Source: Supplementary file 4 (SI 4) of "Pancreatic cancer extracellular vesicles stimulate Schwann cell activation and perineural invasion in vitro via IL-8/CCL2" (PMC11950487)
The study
The authors collect extracellular vesicles from serum-free medium conditioned for 24 h by two human cell lines, PANC-1 (pancreatic ductal carcinoma) and hTERT-HPNE (pancreatic duct epithelium), and test what they do to human Schwann-like cells grown in nerve-matrix hydrogels.

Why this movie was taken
It is one of six recordings (SI 1-6) cited for nanoparticle tracking on a NanoSight NS300. No cells are filmed. A diluted vesicle sample is pushed through the instrument by continuous syringe flow, and particles are seen by the laser light they scatter; no fluorescent marker is mentioned. Single greyscale panel, no labels, clock or scale bar. Reads lasted 30-60 s, five per sample; the exact length of this read is not stated. Many of the 1498 frames are repeats. Vesicles were isolated by ultracentrifugation, a 100-kDa filter or the ExoQuick Ultra kit; which cell line and isolation method this file shows is not stated.

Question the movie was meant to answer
How many particles are in the sample, and what sizes are they, judged from their movement?

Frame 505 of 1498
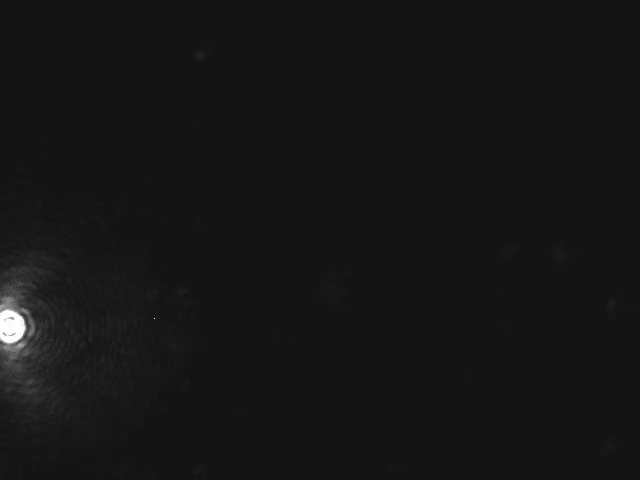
The system is a suspension of nanoparticles shed by pancreatic duct-lineage cells, either carcinoma or non-tumour, now cut off from the cells that made them. In general, cells release such vesicles by fusing multivesicular bodies with the plasma membrane (exosomes) or by budding the membrane outward (microvesicles). Each is a lipid bilayer around protein and RNA that a recipient, here a Schwann-like cell, could bind or take up. In the chamber, the vesicles are passive: water molecules jostle them, smaller ones diffuse faster, and the syringe flow adds a shared drift. Tracking will separate the two, convert each particle's random motion into a hydrodynamic diameter, and count particles per volume.

At this moment the sample looks sparse, with perhaps ten faint, blurred scatterers well apart, consistent with dilute small vesicles, several probably out of focus. One particle far outshines them, saturated and ringed by diffraction. Because small particles scatter roughly with the sixth power of diameter, it is probably a large vesicle, aggregate or contaminant, though its halo exaggerates its size and could hide dim neighbours. Scatter alone cannot distinguish vesicles from protein aggregates, and one still frame shows no motion, so sizes remain open.

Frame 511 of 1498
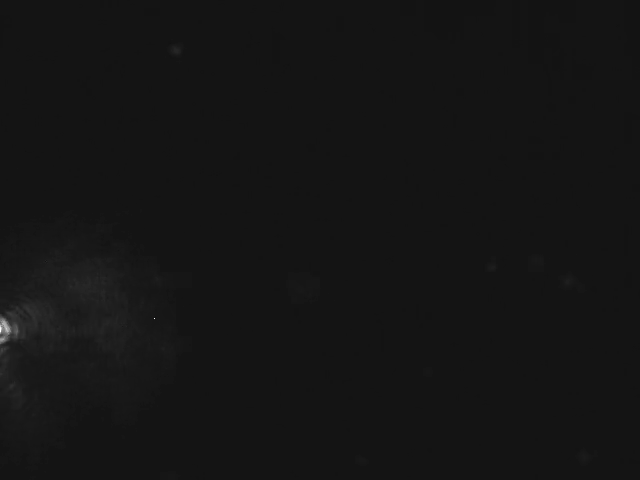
The suspended particles are being carried along together by the syringe flow while water molecules knock each one off that common path. Nearly every scatterer that can be followed shifts toward the side where the dazzling particle sits, which fits shared drift. On top of this, two close neighbours move sideways to the flow in one direction, while a third beside them travels almost twice as far and veers the opposite way. Uneven flow speed with depth could explain different distances, but not opposite sideways steps, so these are probably diffusion. The farthest mover may be smaller, but a single short displacement cannot size it; that takes the mean squared displacement over many steps.

The brightest particle is swept out of view, so it is freely suspended, not stuck to the glass, and its dimming reflects exit, not breakdown. The pinpoint that never moves is probably a camera defect, not a vesicle to count.

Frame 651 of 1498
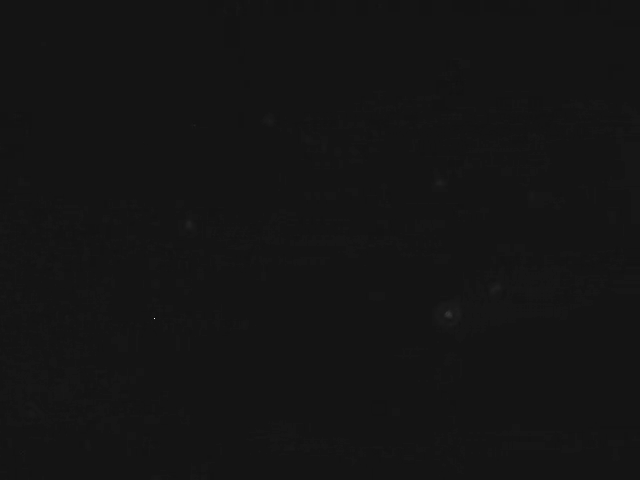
The syringe flow has replaced nearly the whole population in view, so the vesicles now in the beam are probably a fresh draw from the same suspension. The drift stays in one direction, and at that pace a typical particle would cross most of the field in this interval. The dazzling particle's glow lingers briefly after its core leaves, then vanishes, with no sign that it broke up.

Two sharp newcomers do not complete the crossing. Each enters upstream, holds its brightness, then fades within a few frames while still in the upstream third of the field, probably by leaving focus or the beam, so tracking gets only a short run of steps from each.

Early in the interval, one badly defocused particle lags sharper ones, covering about half their distance. A persistent lag fits slower fluid at another depth, probably nearer a chamber wall, better than random diffusion. This weakens my earlier suggestion that the farthest mover may be smaller: drift must be subtracted before sizing.

About five scatterers are now clear, one moderately bright with a diffraction ring, probably a larger or better-lit particle. Fewer visible spots need not mean vesicle loss, because small counts fluctuate as fluid passes and video compression blurs the faintest ones away.

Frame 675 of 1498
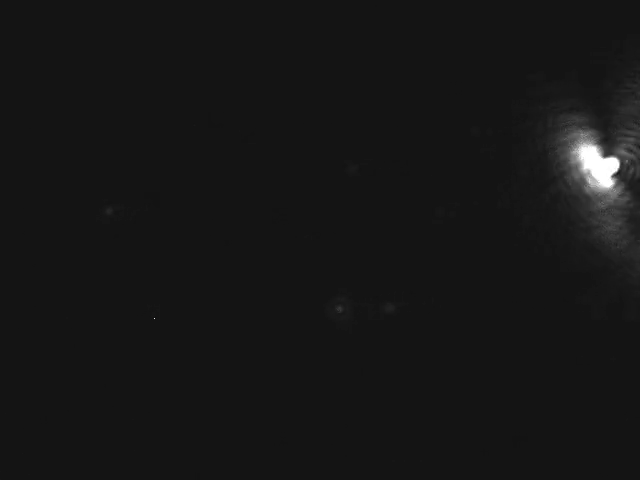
The flow delivers a second dazzling particle from the upstream side, so this suspension carries rare, very large scatterers among its dim vesicles. Its glow arrives before its core, and once inside the field it shows several saturated lobes and a lopsided fan of scattered light. That suggests an irregular body, probably a vesicle or protein aggregate or a contaminant rather than one round vesicle. Two particles close together would also fit, and the lobes are optical, not a true outline. Nothing shows clumping happening here.

The ringed particle and its dimmer neighbour advance almost equally, probably in the same fluid layer, while a third particle downstream lags. Within the pair, each wanders back and forth across the flow, as diffusion predicts, in steps of similar size. My earlier suggestion that the ringed one is larger is therefore weaker; focus or beam position could explain its brightness, though so few steps cannot settle size. The uppermost particle fades from view without reaching an edge, probably by leaving the focal depth, so it is lost to tracking rather than destroyed.

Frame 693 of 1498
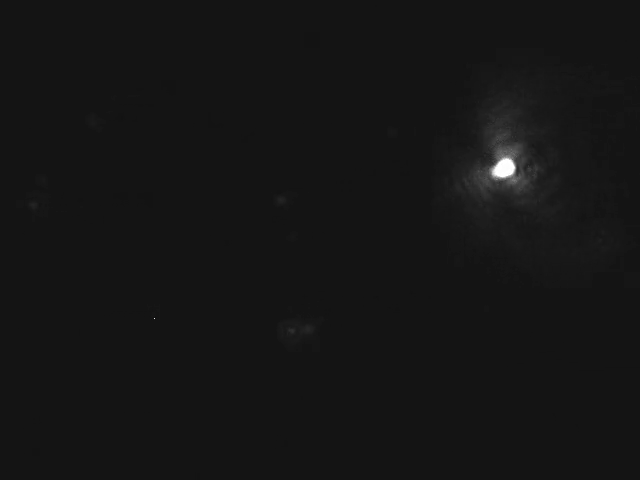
The flow carries the dazzling particle into the field along an almost straight path, with little of the sideways wander seen in the smaller vesicles. That fits a large body that diffuses slowly. It also advances farthest, but drift carries all sizes alike, so it probably lies in a faster fluid layer. Its lobes and fan swing to new angles, and its saturated core contracts to one compact spot. An irregular particle tumbling in the flow would do this, though changing focus or illumination could contribute; nothing visibly splits off.

The dimmer neighbour gains on the ringed particle until their haloes overlap, so my earlier idea that they share a fluid layer now looks doubtful. Both also shift sideways by similar amounts, while a particle farther downstream barely does. Their two centres stay distinct, so this shows convergence in projection, not binding or fusion. Such a crossing could still confuse tracking and bias sizes.

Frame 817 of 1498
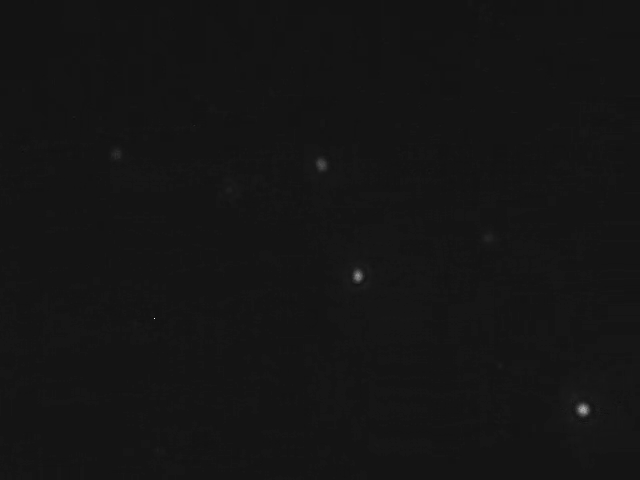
The flow keeps exchanging the vesicles in view, and two sharp particles now advance side by side at almost the same steady rate, so they probably share a fluid layer. Their sideways wander differs, the brighter shifting farther across the stream than its neighbour. A dimmer particle ahead of them first takes a shorter step than the pair, then a much longer one. Slow fluid at one depth would not reverse like that, so it probably diffuses faster and may be smaller, though a change of depth remains possible.

The dazzling particle loses nearly all its scatter in mid-field, leaving at most a modest spot on its path, which then disappears. No spray of fragments appears, so it probably left the beam or focal depth rather than broke up. Its earlier core shrinkage may therefore have been the start of this exit, which weakens my tumbling explanation.

The converging pair separates as the flow carries it on, supporting a crossing in projection rather than lasting binding or fusion. A new bright particle has entered upstream.

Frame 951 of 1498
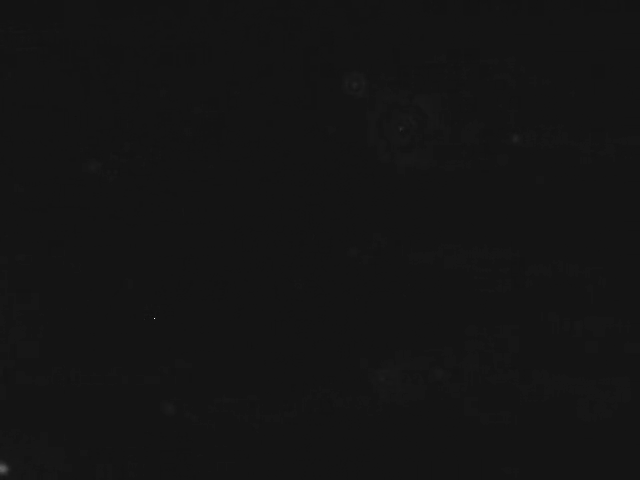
The flow clears the bright vesicles from view and leaves a faint group, the last sharp one just reaching the downstream edge. This is probably a chance gap in a dilute suspension, not vesicle loss, although dim survivors may fall below the detection threshold and be undercounted.

A strongly ringed particle enters upstream and advances at only about a third of the sharp particles' pace, almost straight. Several rings mean defocus, so it probably lies in slower fluid nearer a wall, which supports the earlier depth explanation for lagging. It fades out, then a fainter ringed particle appears where that slow drift would have carried it, probably the same one.

Of the two brightest sharp particles, one keeps a nearly even pace while the other alternates short and long steps and brightens midway. Diffusion or depth changes could cause this; brightening need not mean growth. That uneven particle also belonged to the earlier side-by-side pair, so their shared fluid layer now looks less certain.

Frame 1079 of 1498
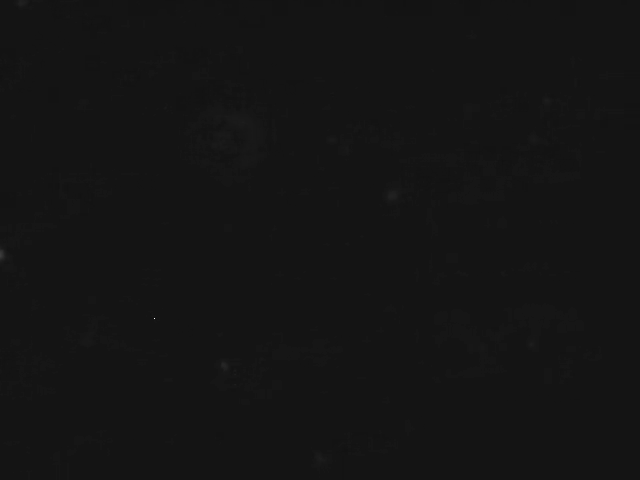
The flow refills the field with brighter vesicles and then thins it again, supporting the view that the earlier gap was chance in a dilute suspension rather than loss of vesicles.

The strongly ringed particle creeps on almost straight, disappears, then returns where its slow drift predicts. This strengthens the case that the earlier fading and reappearing spot was one particle, intact throughout, though video compression may have erased such faint rings. A second, more tightly ringed particle travels about twice as fast, and most sharp ones faster still, consistent with slower fluid farther from the focal plane, probably toward a wall.

Two bright particles change pace oppositely: the upstream one slows and dims while the one nearing exit takes a longer step and veers sideways. A pulse in the syringe flow would affect both alike, so diffusion or changes of depth are more likely. The dimming probably reflects leaving focus or the beam, not a shrinking vesicle.

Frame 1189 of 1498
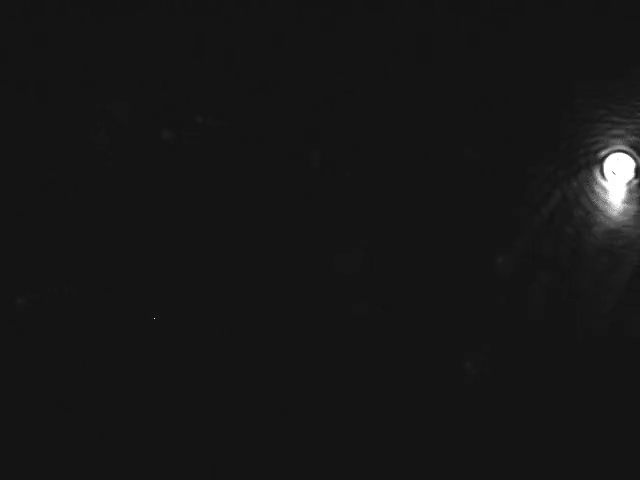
The flow brings in a third dazzling particle, so very large scatterers are a rare but recurring part of this suspension rather than a single stray. Its saturated core with one bright lobe and fan resembles the second one's early appearance, which again fits an aggregate, large vesicle or contaminant. The repeated shape may owe as much to the optics as to an irregular body, and the glare could hide dim vesicles nearby and bias their count.

The strongly ringed particle keeps an even, almost straight drift, about a third of the pace of a sharp particle, while its rings flash into view and vanish again several times, often within a few frames. Such a constant speed suggests it stayed in one slow fluid layer. Switching this abrupt is too quick for a slow body to move in and out of focus, so it probably reflects video compression. The sharp particle reaches the exit at a fairly even overall pace while wandering one way and then back across the stream, as diffusion predicts.

The vesicle that had slowed and dimmed vanishes in mid-field, supporting loss from focus or the beam.

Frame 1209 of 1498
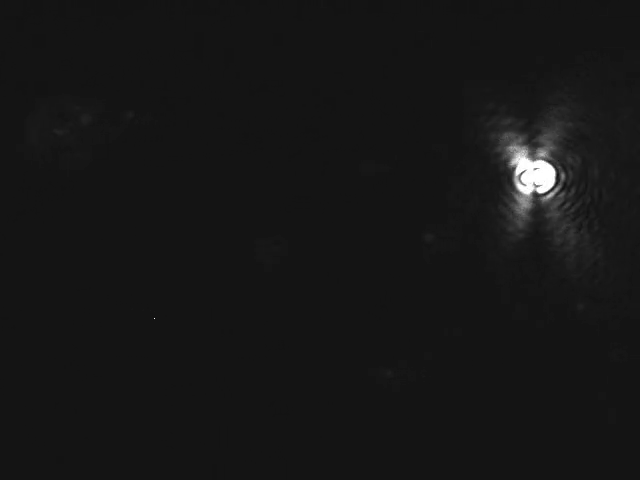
The flow carries the dazzling particle steadily into the field while its scatter swings through one pattern after another: a lobe to one side fades to a nearly round core, a broad flare bursts forward, the core turns compact again, and new fans open. Fixed optics would not redirect the light like this, so the body is probably irregular and tumbling, by rotational diffusion or shear. Since the core stays saturated and nothing breaks off, this revives the tumbling explanation I had weakened for the second one. Its composition remains unknown.

The giant advances about as far as most dim particles across the field, as shared drift carrying all sizes alike predicts. It wanders little across the stream, whereas a dim particle downstream of it veers distinctly sideways, consistent with faster diffusion of a smaller body. Two close particles near the exit keep travelling together, but their spacing opens and closes, suggesting independent diffusion rather than a bound pair.

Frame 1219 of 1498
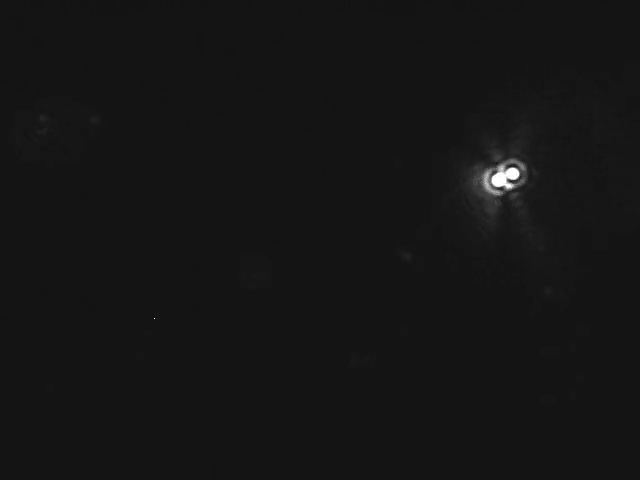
The dazzling particle rides the flow as one two-part body, its scatter falling until the fused glare resolves into two nearly equal, touching cores. Both lobes were already hinted at when the interval began, so this is probably unmasking rather than a split. The lobes stay together while their axis tilts slightly, which fits two vesicles or aggregates stuck together and turning slowly. A single large body could also show two bright points where laser light reflects and refracts, so a doublet is not proven. The fading flares could mean tumbling or the start of leaving the beam or focus.

The giant keeps an almost straight path, while two dim particles nearby diverge across the stream: one veers steadily away from the giant's path, the other wanders back and forth, as faster diffusion of smaller bodies would produce. The pair nearing exit ends farther apart as its leader pulls ahead, adding to the evidence that they are not bound.

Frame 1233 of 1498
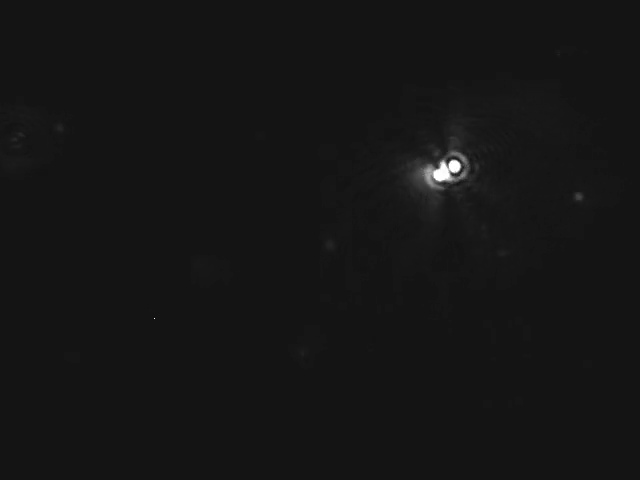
The dazzling particle stays intact in the flow while its scatter surges twice and each time falls back to the same two touching cores. Their spacing hardly changes and nothing detaches, so the earlier dimming was not the start of leaving the beam. Brief flares like these fit an irregular aggregate whose surfaces flash laser light as it turns. However, the line joining the cores tilts only a few degrees and then holds, which argues against free tumbling in the plane of view. It could be rolling or rocking about another axis, or the cores could be fixed reflection points on one large body, so the doublet remains unproven.

The giant again keeps nearly straight, while a dim particle just upstream of its path drifts strongly sideways, by almost as much as it advances, as a small, fast-diffusing body might. A fresh particle enters upstream at about the giant's pace. At the exit, the pair's leader leaves, exposing a ringed, defocused particle at less than half that pace, again consistent with slower fluid off focus.

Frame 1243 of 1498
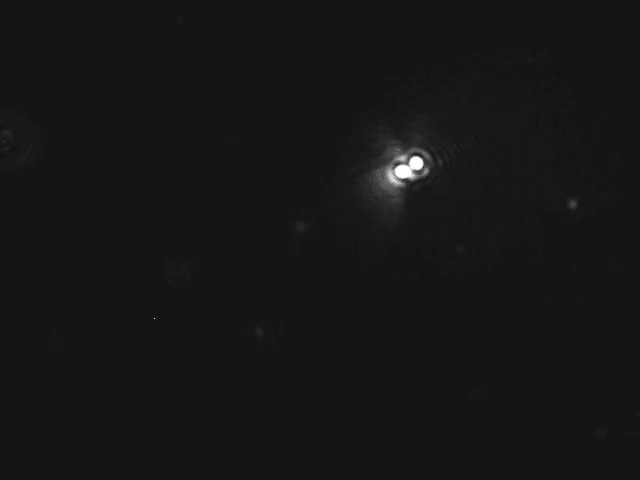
The giant particle rocks as the flow carries it, and it stays whole. The line joining its two cores swings by roughly 20-25 degrees during a flare and then returns, although saturation distorts the angle at peak brightness. This weakens my earlier argument that a nearly fixed axis speaks against tumbling in the plane of view. Back-and-forth turning fits rotational diffusion of an irregular body better than steady rolling in shear. Two small spots beside the cores come and go, so they are probably reflections or interference, not attached vesicles; a single large body remains possible.

The recent upstream arrival nearly stalls, slipping briefly against the flow and then moving sideways more than it advances, while the giant covers several times that distance. Slow fluid alone could not reverse it, so this is probably diffusion of a small vesicle. Two dim particles farther downstream wander the opposite way across the stream. The ringed particle keeps about a third of the giant's pace, again consistent with a slow layer.

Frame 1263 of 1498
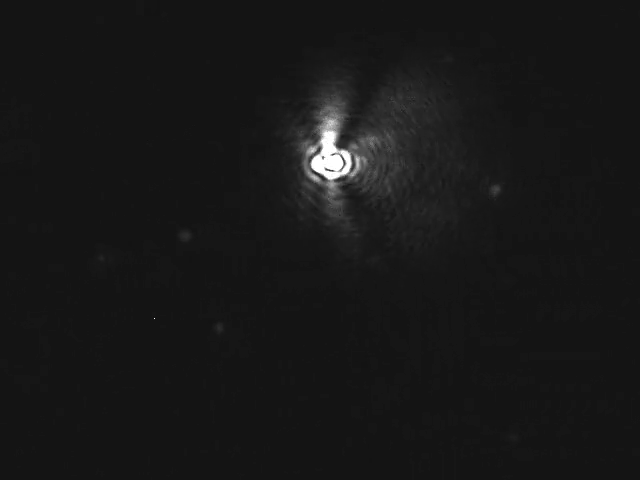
The giant particle turns further as the flow carries it on, so its two cores no longer send equal light to the camera. The line joining them swings from about 30 degrees to within 10-20 degrees of the flow direction. The upstream core gains a bright ring while the downstream one shrinks to a crescent, recovers, then merges into the glare. Reorientation of an irregular aggregate fits, perhaps with one end tipping in depth; nothing detaches, and a single large body is not excluded.

The vesicle that had nearly stalled upstream now keeps pace with the giant. This supports a chance diffusive backstep rather than a persistently slow layer. It drifts across the stream opposite to a dim particle downstream that travels half as far again, while another covers only half the giant's distance; diffusion and depth may both contribute.

A faint, blurred particle sharpens as it advances, probably by moving into focus, and so becomes easier to track. The slow ringed particle exits.

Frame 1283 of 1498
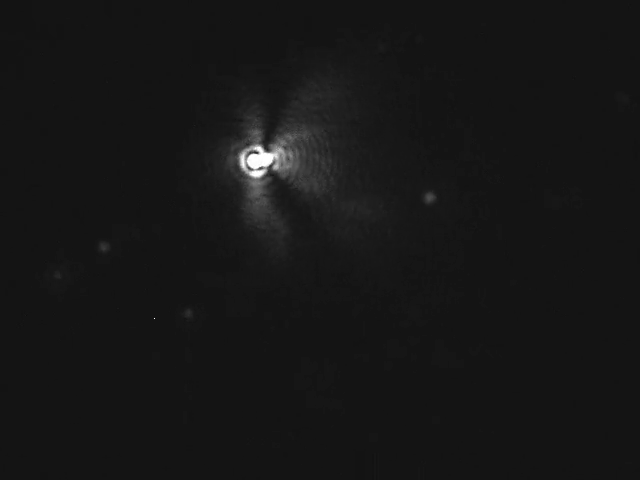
The giant particle keeps turning as the flow carries it almost straight on, and the balance of light between its two cores now reverses. The upstream core, ringed and dominant at the start, gives way to two nearly equal cores. After a flare that briefly shows small spots between them, the downstream core takes over the ring and its partner shrinks. The line joining them stays within about 10 degrees of the flow, so the body is probably tipping in depth or rolling about that axis rather than swinging in the plane of view. Core brightness therefore cannot show which part is larger; nothing detaches, and the doublet remains unproven.

The small vesicle upstream advances almost as far as the giant but wanders back and forth across the stream, supporting faster diffusion at a similar drift. Another, farther downstream, pauses and then runs steadily. The ringed downstream particle and its lower neighbour move only about half the giant's distance, slowing partway; slower fluid at another depth could contribute, but diffusion may explain the uneven steps.

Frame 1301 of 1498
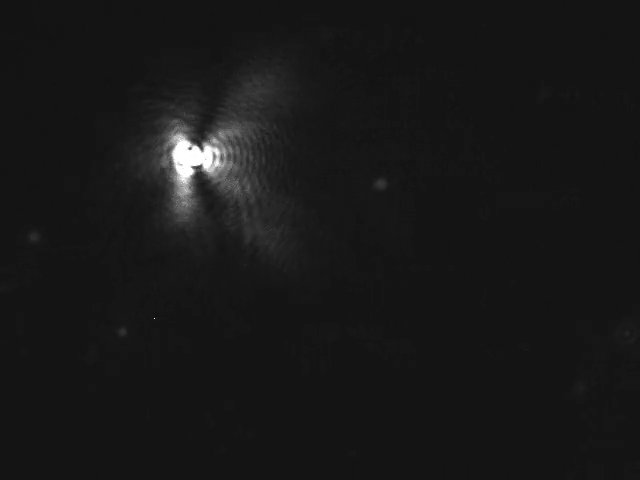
The giant particle keeps rocking rather than turning one way as the flow carries it on in nearly even steps. The core arrangement that ended the last interval, with a ringed downstream core and a smaller upstream partner, is lost in a flare with curved fringes fanning downstream, returns, breaks into extra lobes, partly returns, then flares again. Such reversals fit rotational diffusion of an irregular body. The lobes are probably interference or reflections, since nothing detaches, and the doublet remains unproven.

The small vesicle upstream covers about 70% of the giant's distance, alternating pauses with runs while veering across the stream. Of two downstream, one runs and then nearly stalls; the other wanders first one way, then the other across the stream. Both match the giant's total, and the blurred particle that exits also kept pace. My earlier slow-layer suggestion for downstream particles therefore weakens in favour of diffusion. Two faint, defocused particles enter upstream, continuing the replacement.

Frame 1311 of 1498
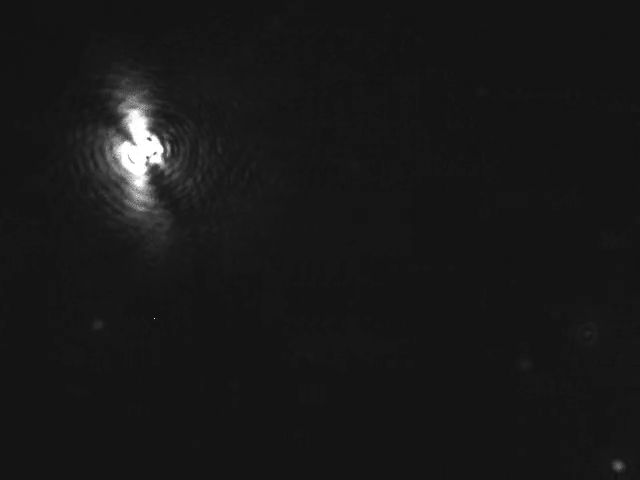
The giant particle goes on reorienting as the flow carries it almost straight downstream. A ringed downstream core with a smaller upstream partner briefly returns. The two then merge into a tilted, elongated core, and the light shifts from a broad upstream fan to a downstream-side flare and finally to opposed flares across the stream. An irregular body turning in the beam, probably by rotational diffusion, would redirect scatter this way. No piece separates, and glare makes its exact tilt unreliable.

The small vesicle between the giant and the upstream edge dims almost to the background in mid-field, probably by moving out of focus or toward the edge of the beam, so tracking is likely to lose it here. Downstream, a dim particle covers about half the giant's distance and wanders across the stream and back, while a faint newcomer slightly outpaces the giant and veers steadily sideways; diffusion fits both.

The ringed newcomer covers about 80% of the giant's distance, though unevenly, so defocus alone does not mark a slow layer, as I had tended to assume. Another fresh particle enters upstream.

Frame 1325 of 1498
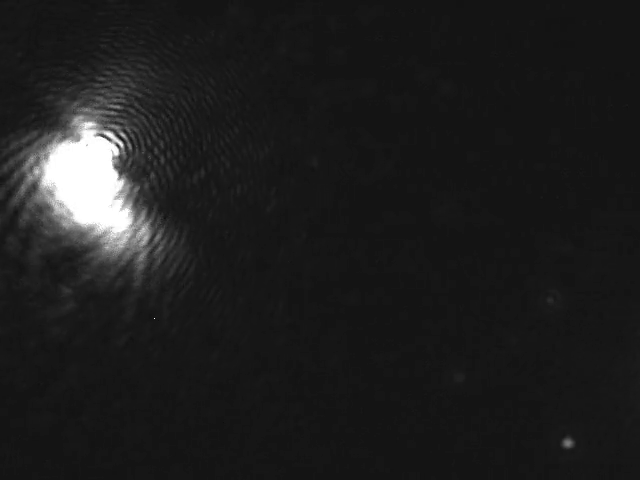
The giant particle stays in the flow and abruptly throws far more light into the camera. Its scatter first contracts around a ringed core, then within a few frames bursts into a broad saturated flare on the downstream side, which shrinks only partly by the end. The ringed feature survives at the flare's edge and keeps advancing evenly, so this is probably an irregular body turning a strongly reflecting face into view, not sudden growth or breakup. Because the flare is lopsided, its apparent centre jumps sideways, which could mimic diffusion in tracking. The doublet is no longer resolvable.

The dim particle downstream veers toward the giant's path and is lost near the glare, probably masked, so a giant can suppress the count of small vesicles beside it. Upstream of the giant, a faint spot reappears where the small vesicle that had dimmed would have drifted, so that vesicle was probably only out of focus. Farther upstream, the faint newcomer travels about a third to a half as far again as the giant but reverses its sideways wander, and the brighter entrant alternates pauses and runs; diffusion fits both. The ringed particle nearly keeps pace, further weakening any simple link between defocus and slow fluid.

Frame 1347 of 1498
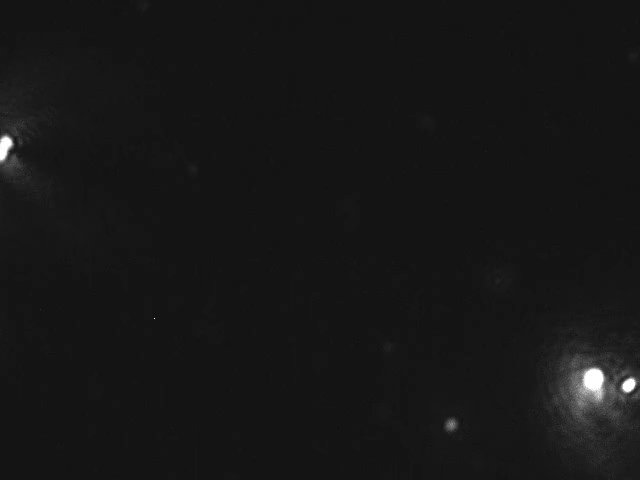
The flow carries the giant to the exit, and its final turns bring back the two-core form. Its flare leaps from one side of the stream to the other within a few frames, splits and collapses, leaving two touching cores now steeply tilted to the flow. The paired form has therefore survived the whole crossing, which favours one rigid, rotating body, though not proof of two joined vesicles. As the glare shrinks, a dim particle emerges just downstream, probably the one lost earlier, supporting masking rather than loss.

A fourth dazzling scatterer enters upstream, its halo preceding a round core, with a smaller bright particle close behind. A dark gap separates them, so they could be neighbours or an aggregate with two bright points; shared motion will have to decide.

The sharp vesicle outpaces the giant by about a fifth, while the ringed one stalls twice and covers about half the giant's distance, so its earlier near-matching pace did not last. Another dim particle veers across the stream and fades, probably out of focus.

